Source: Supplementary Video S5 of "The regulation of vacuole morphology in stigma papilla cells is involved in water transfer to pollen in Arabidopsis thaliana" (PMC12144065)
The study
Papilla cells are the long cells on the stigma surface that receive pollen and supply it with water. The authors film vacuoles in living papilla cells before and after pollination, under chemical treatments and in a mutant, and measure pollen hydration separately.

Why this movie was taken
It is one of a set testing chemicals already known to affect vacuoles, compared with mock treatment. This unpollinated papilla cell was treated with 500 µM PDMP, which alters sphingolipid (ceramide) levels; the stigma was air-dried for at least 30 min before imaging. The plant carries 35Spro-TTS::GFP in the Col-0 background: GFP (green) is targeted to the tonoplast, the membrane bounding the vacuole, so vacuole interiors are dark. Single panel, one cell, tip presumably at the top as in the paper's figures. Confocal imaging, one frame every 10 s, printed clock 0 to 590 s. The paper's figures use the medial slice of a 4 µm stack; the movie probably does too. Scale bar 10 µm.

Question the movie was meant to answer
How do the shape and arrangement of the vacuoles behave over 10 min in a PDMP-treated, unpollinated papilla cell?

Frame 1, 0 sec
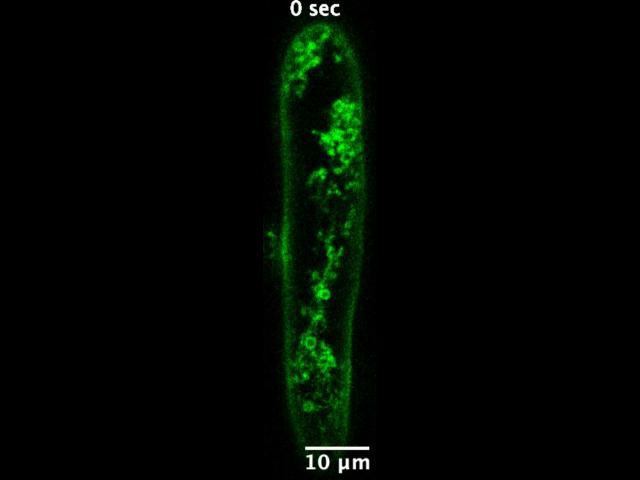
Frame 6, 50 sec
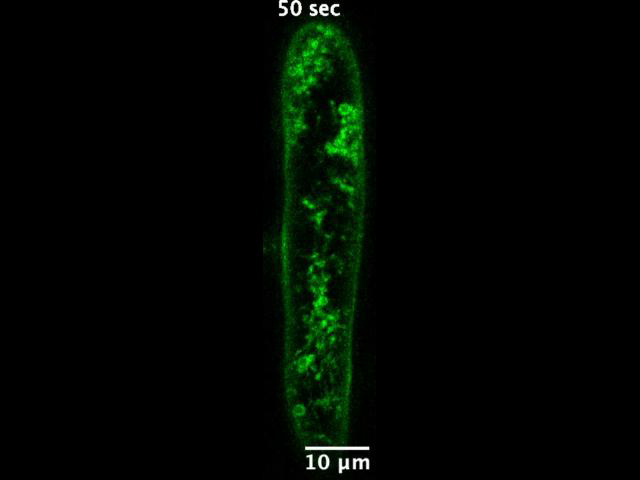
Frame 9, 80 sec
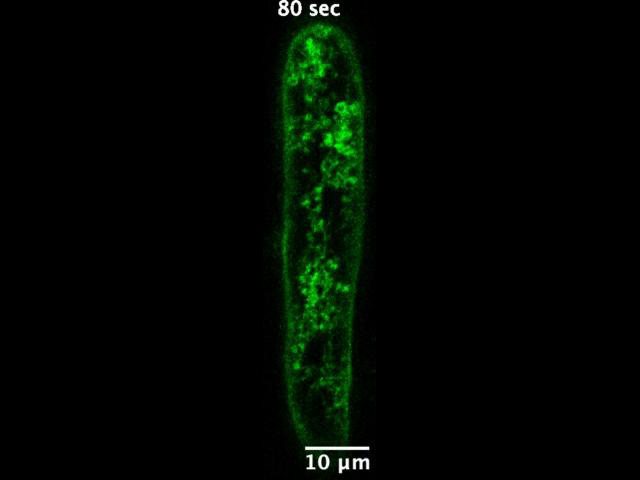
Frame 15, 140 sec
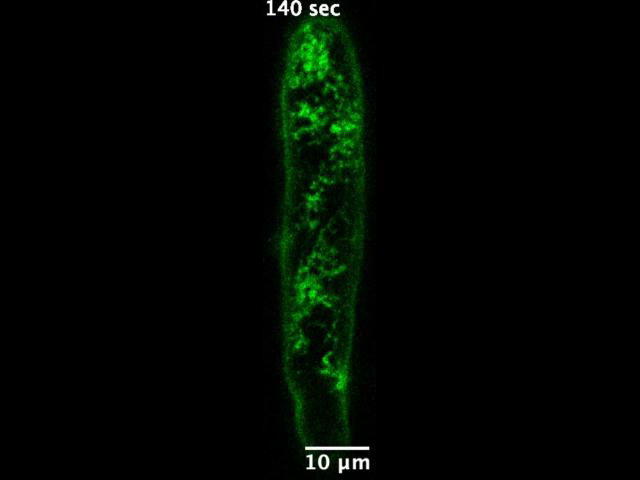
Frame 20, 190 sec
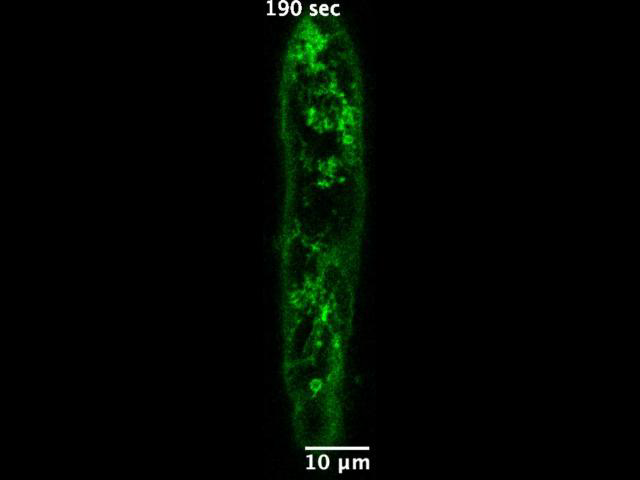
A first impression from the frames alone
Packed 1-2 µm rings give way within about 5 min to broad lumens with smooth borders. Seen: many small rings fill the slice at 0-140 s; smooth borders around broad dark spaces appear from about 180 s and dominate by 330 s. No pairwise fusion was resolved. Known: homotypic fusion can build large vacuoles, for example in guard cells, and PDMP alters vacuole shape in roots. Inference: this could be rapid coalescence, recovery from treatment, drying or handling, a response to the laser, or a different depth coming into focus. If real in 3D, it would be a very fast switch between two vacuolar states in one unpollinated cell.

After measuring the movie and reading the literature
Small vacuole rings clear to large smooth vacuoles
In one drug-treated stigma cell, clusters of tiny vacuoles thin out of the imaged slice between about 3 and 5 minutes, leaving broad smooth-edged spaces, but dark spaces were already there at the start, membrane returns later, and the paper already shows this cell as small vacuoles merging into central ones.

What cannot be tested comes first. Telling fusion from displacement or a depth change needs the z-stacks or a lumen dye; only one slice is published, so the cause stays open.

Papilla cells are restless. In untreated and mock cells the large vacuole is repeatedly pinched, merged and displaced within minutes (paper). The question is whether the PDMP cell does something beyond this: a whole-cell switch from packed rings to broad lumens in five minutes.

The visible change is real in this one cell. Ring-and-granule clusters dominate to about 190 s, and smooth-bordered dark spaces at about 290-380 s. The granular texture sets it apart: 0.58-0.69 over the first 250 s, against 0.33-0.46 in 5 of 5 other movies.

The word "switch" does not hold. Dark spaces up to 4.9 µm across lie between the clusters at 0 s, as dark as later lumens. The ring score falls on average but overlaps between periods. The tip and base thirds lose fine texture; the middle third does not. A smooth-bordered space at the base moves tipward at very roughly 0.1 µm/s, and the tip clears separately at 270-300 s. After 400 s the slice refills with strands and sheets, beyond its starting membrane content.

Clearing is not special to PDMP in these movies. Interior membrane falls and later rises at least partly in 6 of 6. That is weak evidence for a shared clock: minima range over 150-350 s, only 2 of 6 regain their starting level, and a threshold scaled to each frame leaves only a slight dip in PDMP. Packed rings occur in 0 of 5 other movies, but do occur in the one other published PDMP cell, a pollinated one, which clears by 5-6 min. Two cells suggest, but do not prove, a drug effect.

The best account is movement of large compartments through the slice plus some merging (about 60%). Coalescence as the main cause is about 20%; no pairwise fusion was resolved. Depth change alone is about 10%: it fits the 12% narrowing and dimmer rim, but not the tracked edge and staggered clearing.

The paper already reports the core, "fusion with small vacuoles occurred", with stills of this very cell in Fig. 2d. It does not time the change or note the reversal. Among other papers opened, PMC10659295 shows fragmented guard cell vacuoles fused within 20 min, so fast vacuole fusion is a known kind of event. What is left is descriptive detail, of low interest.

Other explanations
1. True rapid coalescence of rings into large lumens as the main cause, the authors' reading. For: rings decline as lumens appear; 2 of 2 published PDMP cells clear. Against: dark spaces at 0 s, a moving basal edge, 0 fusion events resolved, membrane signal later exceeds its start value. About 20%.
2. Change of imaged depth only. For: width falls 12% at 200-300 s, more than in any of the other five, and the rim dims; stacks were taken to check movement but only the medial slice is published. Against: a compartment edge can be followed, tip and base clear at different times, the middle does not. About 10% as the whole cause; a partial contribution is likely.
3. Response to the start of imaging, mounting or drying. For: interior membrane falls after frame 1 in 6 of 6 movies. Against: fixed-threshold minima are spread over 150-350 s; with a scaled threshold they spread over about 150-450 s and E-64d barely returns; no delay or laser dose was varied; single selected cells. About 7%; it can coexist with the best explanation.
4. Bleaching, splice or display artefact. Against: interior signal later rises above its start; no jumps. About 3%.

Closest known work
PMC12144065 (source, opened) is the nearest: same cell, same reading of small vacuoles joining central ones under PDMP. Left over: only the timing, the uneven basal/tip order, the later return of membrane, and the fall seen in 6 of 6 movies, all descriptive.
PMC10659295 (opened, passages): Arabidopsis guard cell vacuoles go from fragmented to fused, complete within 20 min in wortmannin. Same kind of change; different cell and drug; first image after treatment at 20 min, so faster rates are not resolved there.
PMC5181587 (opened, passages): wortmannin fuses fragmented zig-1 vacuoles, assayed after 90 min to 2 h; amyloplast movement still restricted at 3-8 min. Same direction, apparently slower, different drug.
Krüger et al. 2013 (PDMP, Arabidopsis roots, fused vacuoles): known only through the source paper's citation; not found in the searches, not opened.
PMC12716901, PMC10175559 (guard cell vacuoles), PMC11635288 (tubular vacuole network in roots), PMC1190192 (tonoplast architecture, osmotic stress): search results only, not opened.

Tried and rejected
Ring score as proof of fusion: it overlaps between early and middle periods and also scores late strands. Dark fraction at a fixed threshold: noisy; the tip segment reads 0.4 at both 0 and 300 s rather than a one-way rise. Scaled bright threshold: the PDMP dip shrinks to 0.22-0.19, and in E-64d, mock and wortmannin the course is irregular. Cell width as a depth test: PDMP changes most, but rim shape and bleaching confound it. Views of two folders that had not been opened failed. Two searches for the PDMP root paper did not find it.

